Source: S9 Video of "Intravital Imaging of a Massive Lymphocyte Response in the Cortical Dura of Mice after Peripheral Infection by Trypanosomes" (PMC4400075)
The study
The authors infect reporter mice by intraperitoneal injection with Trypanosoma brucei brucei, the parasite of sleeping sickness. They image the meninges and superficial brain of anaesthetised mice by two-photon microscopy through the thinned skull over the parietal cortex, and study the numbers, positions, movements and contacts of immune cells and parasites.

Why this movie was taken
It films T cells and trypanosomes together in the meninges of one living C57BL/6 mouse, 11 days after infection. T cells express DsRed under the hCD2 promoter (red); the trypanosomes (strain GVR35) express GFP (green). Yellow or orange is where the two channels overlap; the caption does not say what it represents. Single panel, described as an XY plane; depth is not given. Frame width 212 µm. The printed clock runs from 0 to 5 min 36 s over 50 frames, so about 6.9 s per frame if evenly spaced. No treatment is mentioned.

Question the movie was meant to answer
Where are T cells and trypanosomes relative to each other, how does each move, and do they make contact, and if so for how long?

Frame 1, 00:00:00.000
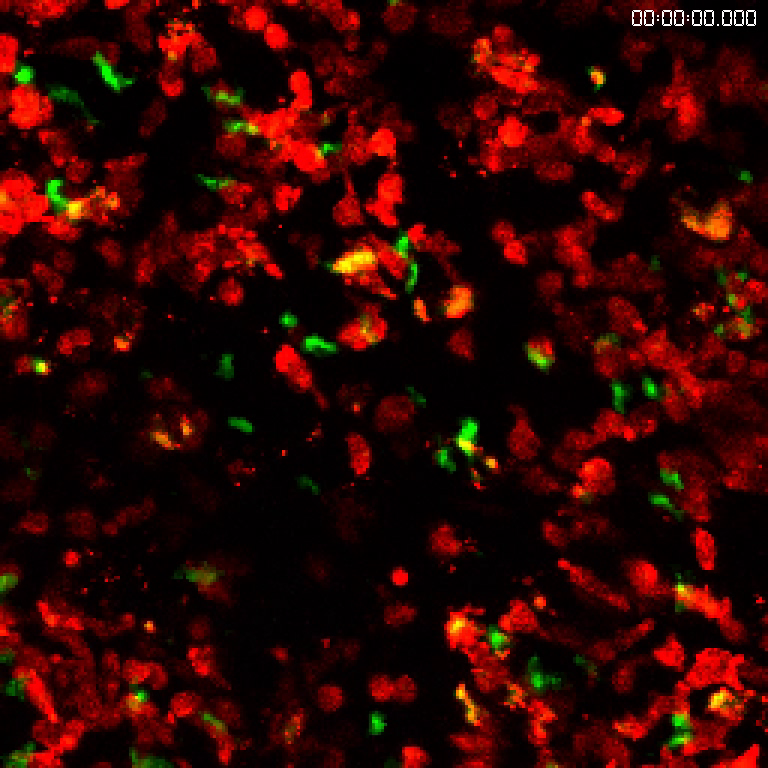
The meninges, the membranes wrapping the brain, are normally patrolled by sparse immune cells. Here, eleven days after infection, they hold a dense T-cell infiltrate with trypanosomes living among it. The layer is probably the dura, where T cells arrive before the parasites and the two then share the same planes (PMC5595162). DsRed under the hCD2 promoter marks the T cells, and GFP marks *T. b. brucei*, an extracellular parasite that swims by beating a flagellum attached along its body. T cells crawl by pushing out a leading edge and dragging a tail. From other work, they do not engulf trypanosomes; they act largely through cytokines and by helping B cells make antibody, so physical contact need not mean killing. The movie asks whether contacts form and last.

At this moment T cells far outnumber parasites, packed into clusters around sparser areas. Many are rounded, but some are elongated or trail a thin process, a shape that suggests crawling. Trypanosomes are scattered singly or in small groups, some in gaps and others against T cells. Most appear as slivers 5-10 µm long, well short of a whole body of about 20 µm, probably because the optical plane cuts through bent, moving cells.

Where both signals coincide, a parasite may be touching or lying above or below a T cell; autofluorescent or parasite-laden phagocytes are another possibility. Simple bleed-through is not, because most of the brightest T cells show almost no GFP-channel signal. One frame cannot separate the rest, or reveal motion.

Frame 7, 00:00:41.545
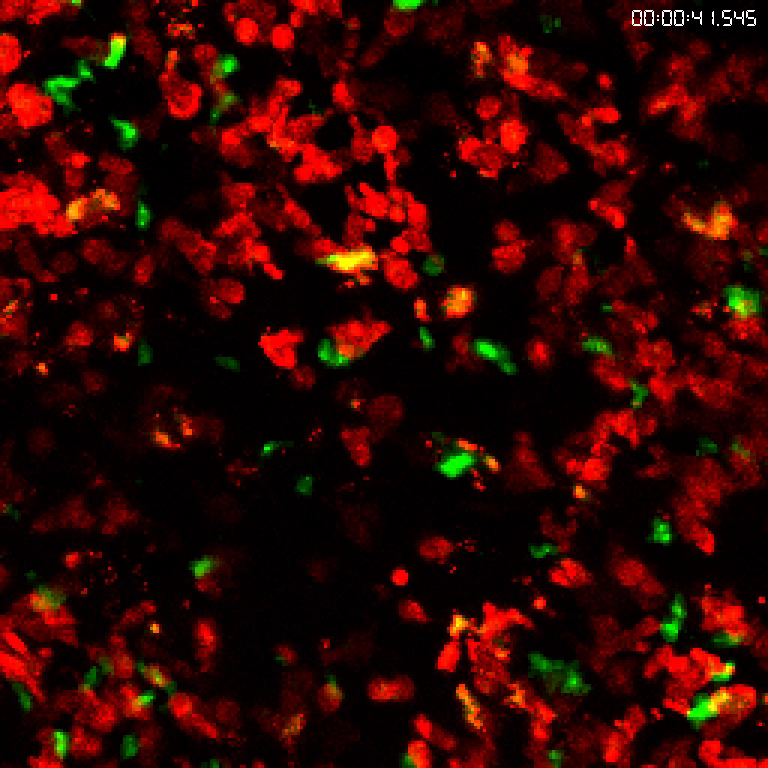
The trypanosomes and T cells are moving on very different timescales. Within about 7 s most parasites have changed place, bend or plane, consistent with flagellar swimming, so few can be followed individually. T cells remain recognisable while they shift by a few micrometres and remodel: one near the centre pulls in its tail and becomes compact, while its neighbours squeeze into a lobed chain, as expected of actin-driven crawling.

Contact looks mostly brief. A parasite lies along the edge of a central T cell for two or so frames, then the parasite signal there shifts away; another, or the same one, is beside that cell at the end. The T cell does not visibly hold on. By contrast, parasite signal persists beside a small cluster of double-signal spots throughout, bending without leaving, perhaps snagged or attached there.

Several double-signal bodies barely move, so passing parasites are an unlikely explanation for them; autofluorescent or parasite-laden phagocytes fit better.

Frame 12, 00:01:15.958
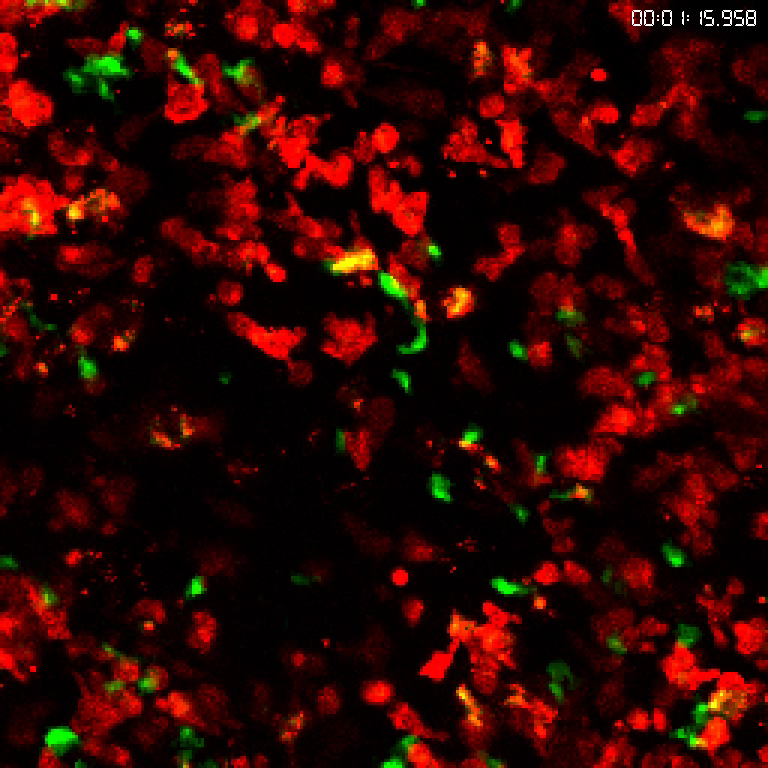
The T cells keep crawling and running into one another while trypanosomes brush past them, and the contacts still look short. A dimmer T cell approaches the compact one left of centre, its tip advancing about 2 µm per frame, until the two touch and form one long outline. The compact cell itself hardly changes, so the new length is a meeting of two cells more than one cell stretching. A parasite overlaps the compact cell in a single frame as the newcomer arrives, too briefly to connect the two events. Its central neighbour meets parasite signal along its edge, loses it, regains it and loses it again, as expected of repeated chance encounters in a crowded space.

The parasite signal at the double-signal cluster divides after about 20 s: one body shifts several micrometres away while another stays against the upper spot to the end. Several parasites therefore share the site, and firm attachment of any one is not shown.

Near one corner, parasites writhe within the same T-cell-poor pocket throughout, perhaps held by surrounding tissue. Near the centre, a curved signal more than 20 µm long resolves into two pieces of about 12 and 10 µm, probably two parasites end to end or one partly out of plane. The main double-signal bodies stay put.

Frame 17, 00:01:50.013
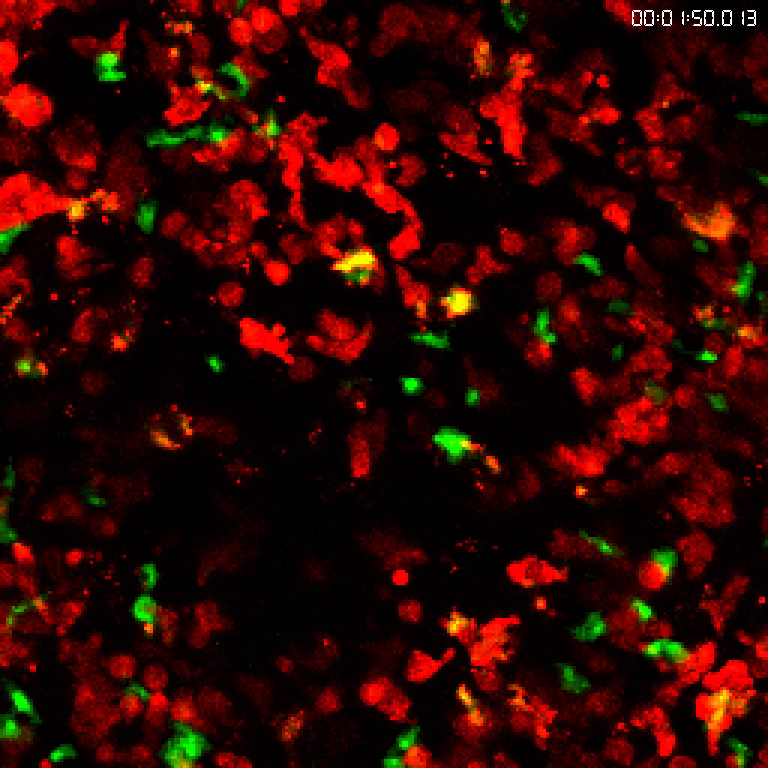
The T cells keep reshaping slowly while parasites come and go, and parasite signal lasts longer beside the double-signal bodies than on ordinary T cells, partly because visitors replace one another. Near the upper centre, a blocky T cell group draws out into a narrow chain, and lower down two T cells merge in outline into one lobed shape, consistent with crawling cells pressing together. One rounded T cell overlaps parasite signal for a single frame, is clear for about 20 s, then has a parasite at its edge again, which fits chance collision.

At the small double-signal cluster, the parasite on the upper spot slides off as another, lying just below, moves up and takes its place by the end. This looks like exchange between visitors more than tethering of one parasite. Parasite signal also reappears repeatedly beside the bright double-signal body near the centre, which itself barely moves. In the last frame one of the paired bodies nearby brightens sharply in GFP, about twofold, without moving, most simply a parasite passing over or under it. These bodies may be phagocytes holding parasites, but no engulfment is visible.

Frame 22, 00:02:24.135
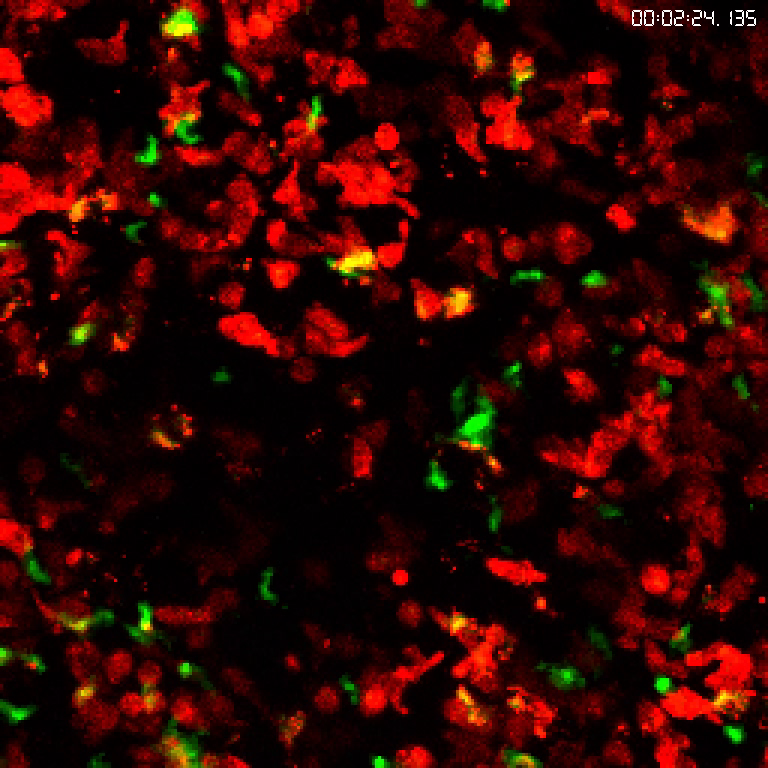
The crowded T cells are pulling apart and sliding past one another, while trypanosomes linger mainly at the double-signal bodies. The narrow T-cell chain near the upper centre draws up into a broad mass; its bridge to the cell below thins and parts, leaving that cell rounded with a trailing tail. Separate cells that had been touching probably explain this better than one cell dividing. The T cell left of centre advances about 5 µm, roughly 9 µm/min, a typical crawling speed for T cells in other tissues. Near the lower right another T cell pushes its front about 9 µm out from a double-signal body, which stays behind unmoved, so that body is not part of the crawling cell.

The parasite seen earlier on a rounded T cell near the lower right shifts off, one is back at its edge about 14 s after the first contact, and it is clear again by 20 s, so this contact too is transient and repeated. At the small double-signal cluster, however, parasite signal persists throughout, spreading and branching as if several parasites gather or exchange places. The bright body near the upper centre also keeps a GFP-rich edge in every frame, longer than a passing swimmer would explain. Tethering to a phagocyte remains possible, but neither marker identifies one.

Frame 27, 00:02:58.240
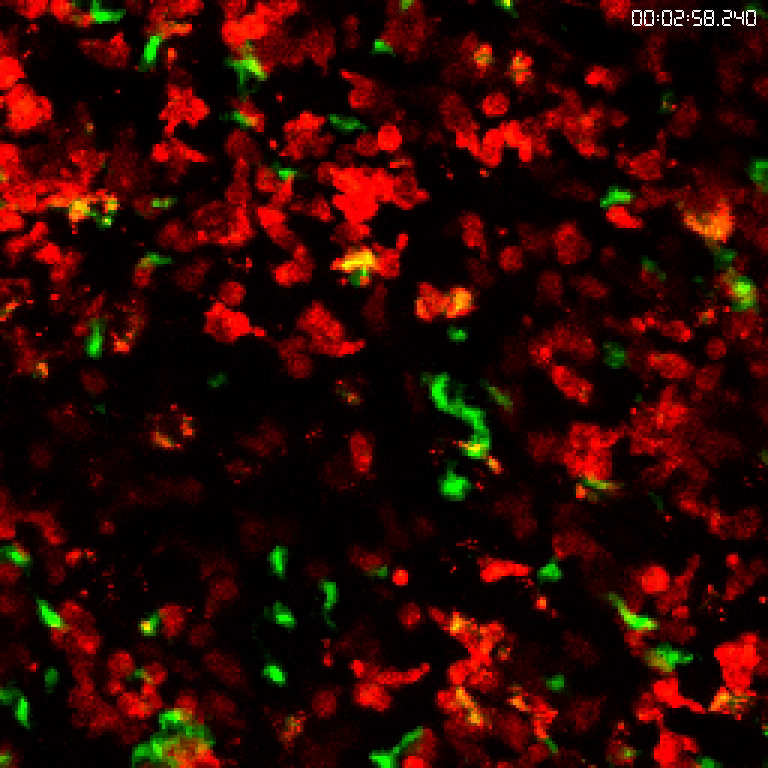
Trypanosomes are now streaming to and fro through a narrow T-cell-poor lane between the small double-signal cluster and the paired bodies above it. Parasites stretch up the lane, touch the double-signal body of that pair and brighten its GFP for about 7 s, then drop back, leaving the dimmer mixed signal. Passing parasites therefore add to a stable underlying signal there. By the end a sinuous GFP band of about 30 µm lies in the lane, either one extended parasite or several end to end. Tissue fibres or a vessel edge may guide them, but neither is labelled.

Elsewhere, a parasite crosses the upper-central T-cell cluster in one frame only, without obvious effect. The T cell left of centre crawls on in the same direction, about 4 µm in 27 s, with a lobed front and a thin tail trailing behind it. A strongly double-signal spot near the upper edge largely loses its GFP, so some overlaps do come apart, whereas parasites keep massing around a group near the lower edge.

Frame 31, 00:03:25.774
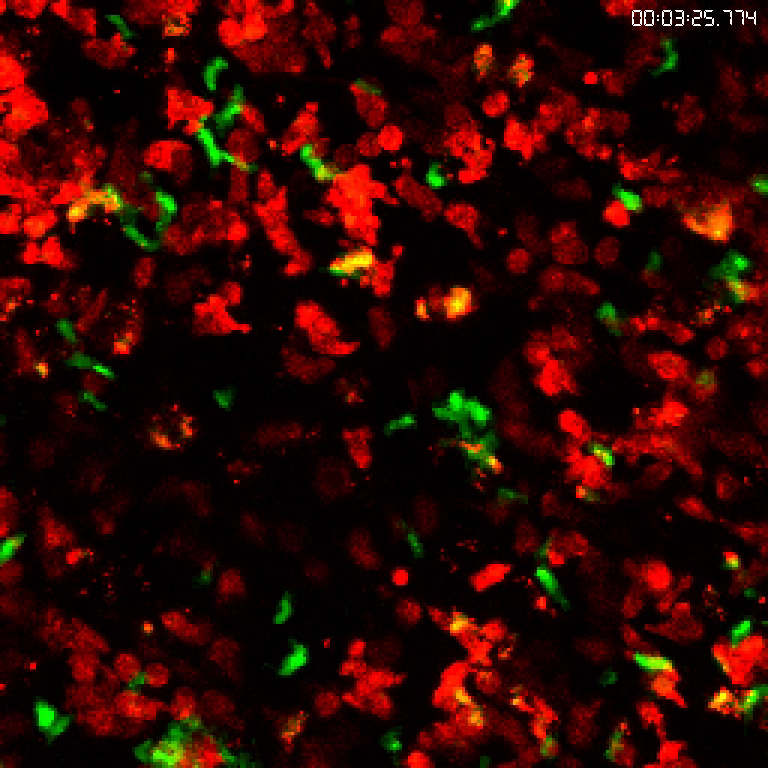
The trypanosomes are separating and regrouping around the small double-signal cluster while others thread between T cells. Within 7 s the long band in the lane breaks into shorter bodies that reappear on different sides of the cluster, then gather into a lobed mass. Several parasites end to end therefore explain that band better than one extended parasite. GFP remains beside the cluster throughout, but changing individuals probably maintain it.

Ordinary T cells may have longer encounters too. Near the lower right, GFP massed over a dim T cell passes onto its brighter neighbour and stays on that cell for the last three frames, spreading, stretching and finally lying along its edge. This weakens the earlier contrast with double-signal bodies, though successive visitors could look the same. Nearby, GFP nears a T-cell group over successive frames and ends at its edge, plausibly one parasite swimming between cells.

In the upper-left infiltrate, sinuous, nearly full-length parasites come into plane between T cells, so dense T-cell crowding does not exclude them or visibly stop their movement.

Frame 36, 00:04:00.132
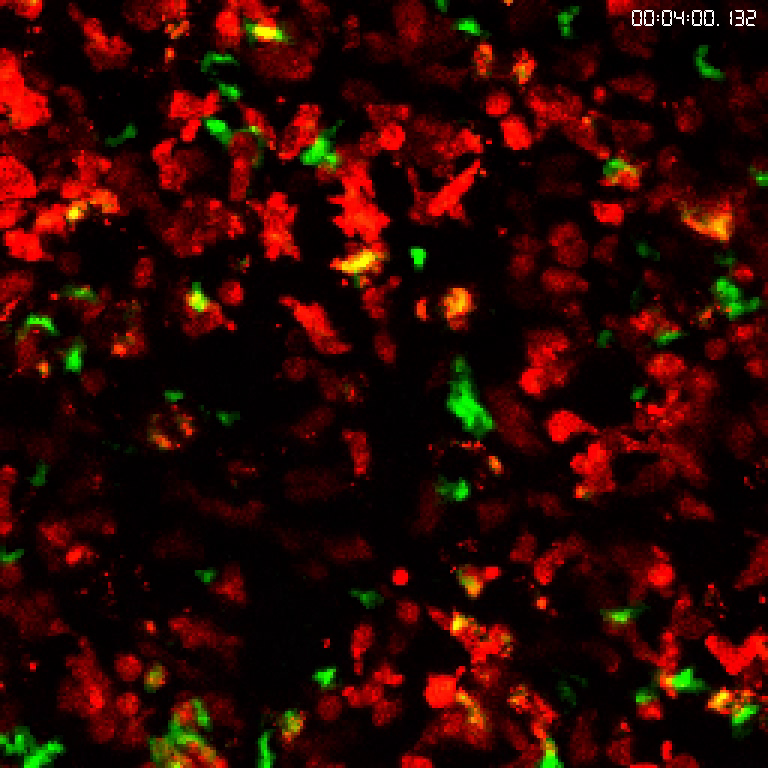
The parasites have mostly cleared the small double-signal cluster, which stays in place while they carry on moving in the adjoining lane. Their lobed mass draws up the lane, compacts, extends into a band of about 20 µm and ends several micrometres away, with another parasite below the cluster. Stable tethering there now looks less likely; the lane probably confines or attracts swimmers.

One T cell works out of the upper-central group and stretches into a spindle about 20 µm long, typical of crawling, its leading end sliding onto two dimmer T cells. What is probably one trypanosome touches it, leaves and travels about 20 µm into the gap within 20 s, then slows and turns almost in place. The T cell makes no visible pursuit.

The longest T-cell encounter is near the lower right, where GFP stays on the same T cell in every frame and has now done so for nearly 50 s; at one point a body about 20 µm long lies right across it. The signal changes shape and number throughout, so several parasites probably take turns. GFP also remains at the upper end of the jagged central T-cell column, while below and left of it a parasite stays on a small round T cell for only two frames before GFP overlaps the lobed cell next to it. None of these parasite signals is visibly immobilised.

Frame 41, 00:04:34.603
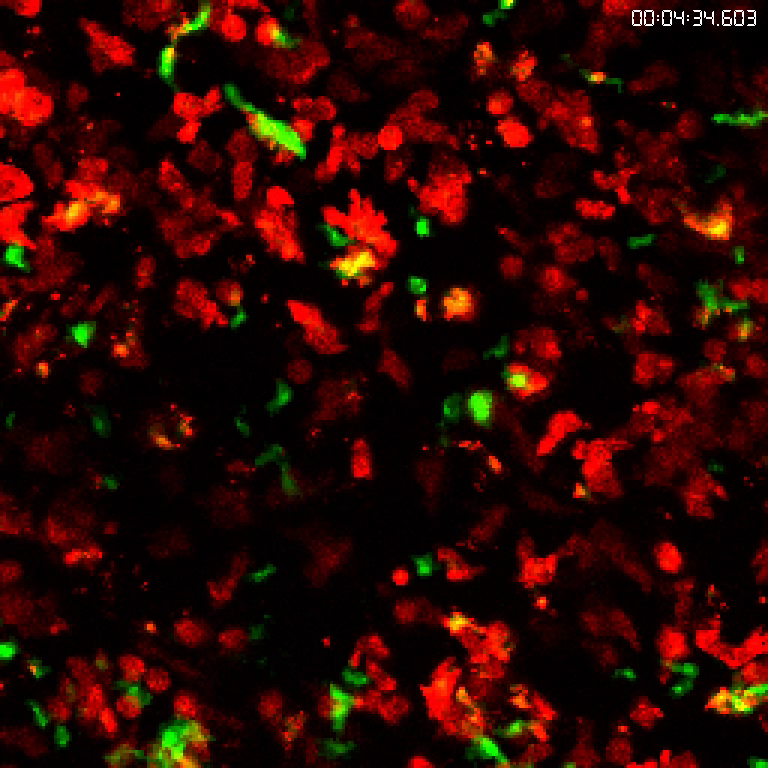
The longer encounters are coming apart, while the T cells go on remodelling without visibly holding parasites. Near the lower right, the T cell that had parasites on it for about a minute crawls away: its rear draws in by about 8 µm over 27 s and the GFP is left behind, with only faint signal near its end afterwards. GFP leaves the lobed T cell at the lower left of the central column within about 7 s, and parasites reappear beside that pair of cells only intermittently. At the column's upper end, GFP slides off over about 14 s as that end shortens. The column then spreads short, finger-like protrusions, and a thin parasite comes alongside its left flank. The protrusions probably reflect actin-driven crawling; nothing shows that the parasite triggers them.

The spindle-shaped T cell shortens over about 20 s on top of the two dimmer T cells it had reached, and their outlines merge into one lobed mass. Parasites keep stretching and turning in the adjoining gap and the lane, so swimmers linger in these T-cell-poor spaces.

In the upper-left infiltrate, branching GFP becomes a thick band nearly 30 µm long across T cells, probably several overlapping parasites. The main double-signal bodies remain fixed as parasites pass.

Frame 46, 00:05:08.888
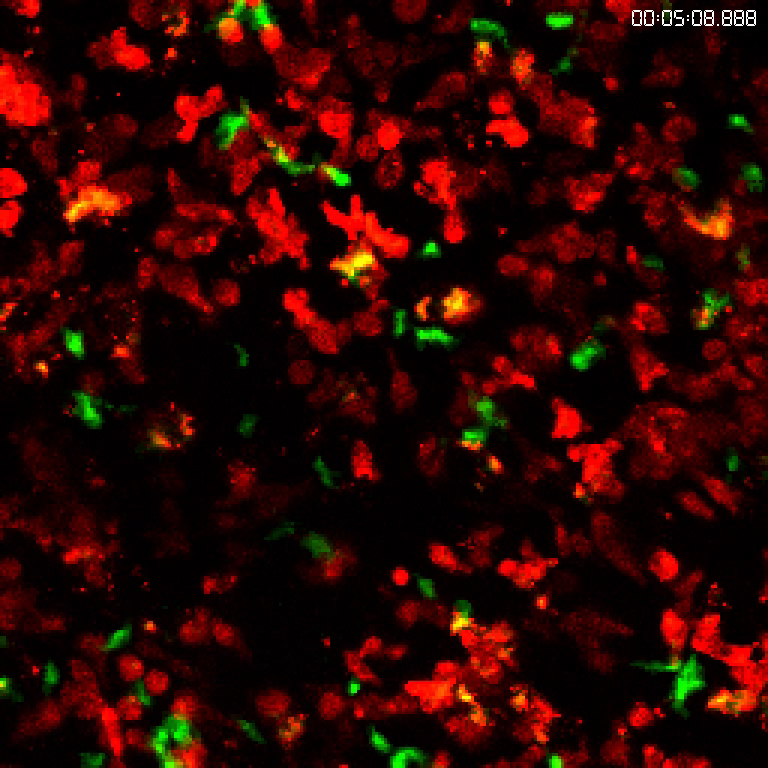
The T cells separate and extend again while parasites keep touching them and leaving, so neither partner visibly holds the other. The merged T-cell mass beside the central gap resolves: its lower cell slides out as a rounded body joined by a narrowing neck, near where a separate T cell lay before the spindle covered it. It is therefore more likely that cell emerging than a new protrusion. A parasite touches this mass, swims clear within about 7 s, and a parasite meets the rounded end just as briefly. The jagged column's many short protrusions resolve into a few longer arms, probably as actin-rich extensions compete and some retract.

At the upper end of the lane, GFP overlaps one T cell for roughly 27 s in changing patterns, then is gone as the cell thins and stretches. Its mixed signal therefore most likely came from visitors, not captured parasite material. Parasites gather again at the small double-signal cluster for about 20 s, favouring a site that swimmers revisit over one that tethers them.

In the upper-left infiltrate, the thick band sheds separate bodies and loses about half its area within 7 s, which supports more than one parasite.

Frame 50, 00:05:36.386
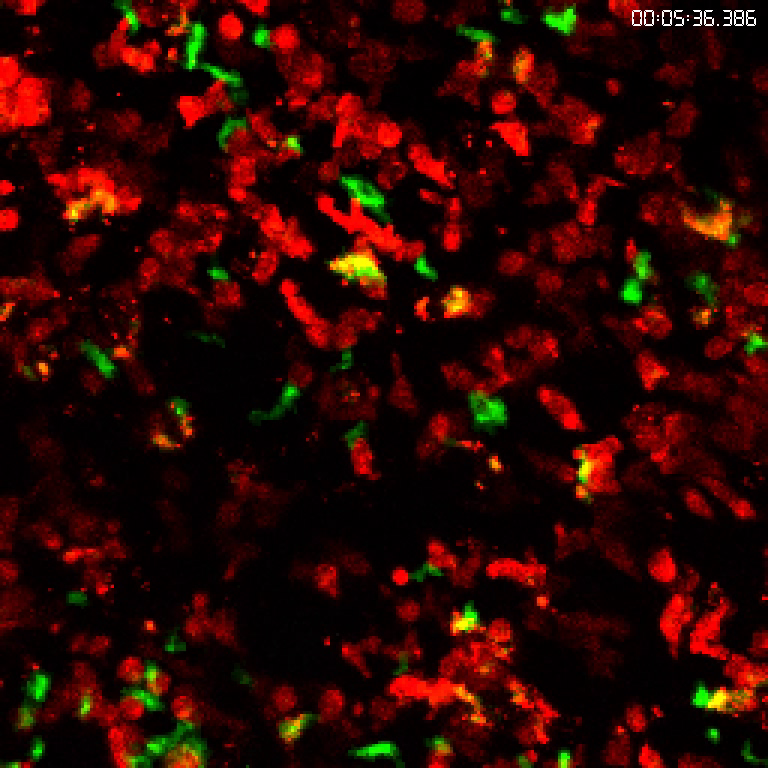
The T cells go on crawling and reshaping as parasites swim past, and no parasite is visibly stopped. The jagged T cell gathers its arms into a longer axis and advances one end by about 3 µm, as expected when one leading edge wins over competing protrusions. GFP stays along its upper flank for about 20 s, reaching nearly 20 µm long before folding into a broader shape. Its advancing tip also meets a small parasite signal that then shifts and bends, so this could be chance contact, and chasing is not shown.

Beside the central gap, the neck between the emerging T cell and the one above thins until they almost part, which fits two cells separating after an overlap. To the right of the small double-signal cluster, a parasite reaches a fixed double-signal spot at a T cell's corner and one frame later spreads along that cell's edge, still in contact at the end.

GFP stays just above the small double-signal cluster but draws away from its spots, supporting a pocket that swimmers occupy over firm tethering. Overall, contacts with T cells last from seconds to about a minute, with some cut off by the recording.

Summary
Eleven days into infection, the meninges hold a dense infiltrate of crawling T cells, with extracellular trypanosomes swimming through and around it. The two run on different clocks. T cells reshape over tens of seconds by extending and retracting, probably through actin: one left of centre kept going in one direction at about 9 µm/min from 2:04 to 3:26. They also collide, overlap and part, so some apparent shape changes are two cells sharing an outline, as when a spindle-shaped cell (4:00) slid onto two neighbours (4:34) and they separated again by 5:36. Trypanosomes bend, turn or leave the plane within one 7 s interval, as flagellar swimmers would.

Parasites crossed T-cell-rich areas but also lingered in T-cell-poor pockets. They filled a narrow lane near the centre as an end-to-end band at 2:58, which soon broke into separate bodies, and mostly cleared the adjoining double-signal cluster by 4:00. They returned near it by 5:08. Several double-signal bodies barely moved throughout, so they are probably not passing overlaps. T cells showed no visible capture, pursuit or killing, although cytokine or antibody effects would be invisible here.

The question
The movie answers it partly. T cells and trypanosomes share the same spaces, including dense infiltrate. T cells crawl by micrometres while parasites swim and writhe. Apparent contacts are frequent and mostly last from one frame to about 30 s. The rounded T cell toward the lower right has a parasite at its edge at 1:50, again at 2:04, and none at 2:11; overlap at the top of the lane lasts roughly 27 s before 5:08; other contacts continue at 5:36. The longest T-cell association followed runs for about a minute, from 3:12 to about 4:14 on one T cell near the lower right, and ends as that cell crawls away from the parasites.

Durations are uncertain because parasites can exchange places between frames, as the changing shapes in that longest case suggest, and one plane of unstated depth cannot prove membrane contact. Longer association at double-signal bodies does not count as T-cell contact until those bodies are identified.

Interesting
1. Double-signal bodies stay put from 0:00 to 5:36, including two near the centre. They could be phagocytes holding parasite and T-cell material, or autofluorescent cells. Simple bleed-through is unlikely, since most of the brightest T cells carry almost no GFP-channel signal, and small red spots of unknown origin are reported in this reporter line (PMC5595162). I am confident they are stationary, but not what they are. Macrophage reporters, spectral imaging and mice infected with non-fluorescent parasites would test this.

2. Parasites mass repeatedly near the lower-left edge (1:50, 2:58, 4:34, 5:36), where GFP area rises two- to fourfold over the start, and in the central lane. Matrix or vessel walls might confine them, or local cues attract them; in the mouse dura, trypanosomes are reported to move mainly within volumes about 50 µm across (PMC5595162). Recurrence is fairly clear, the cause a guess. Faster volumetric imaging with collagen and vessel labels, comparing residence times, would help.

3. Some DsRed bodies hardly move among crawling neighbours, including a rounded one in the upper-central infiltrate and a small round one below centre, about 5 µm across. They might be arrested T cells, or dying cells or fragments, especially the small one. I am fairly sure of their position, unsure of their state. Calcium and cell-death reporters with longer recording could distinguish these.

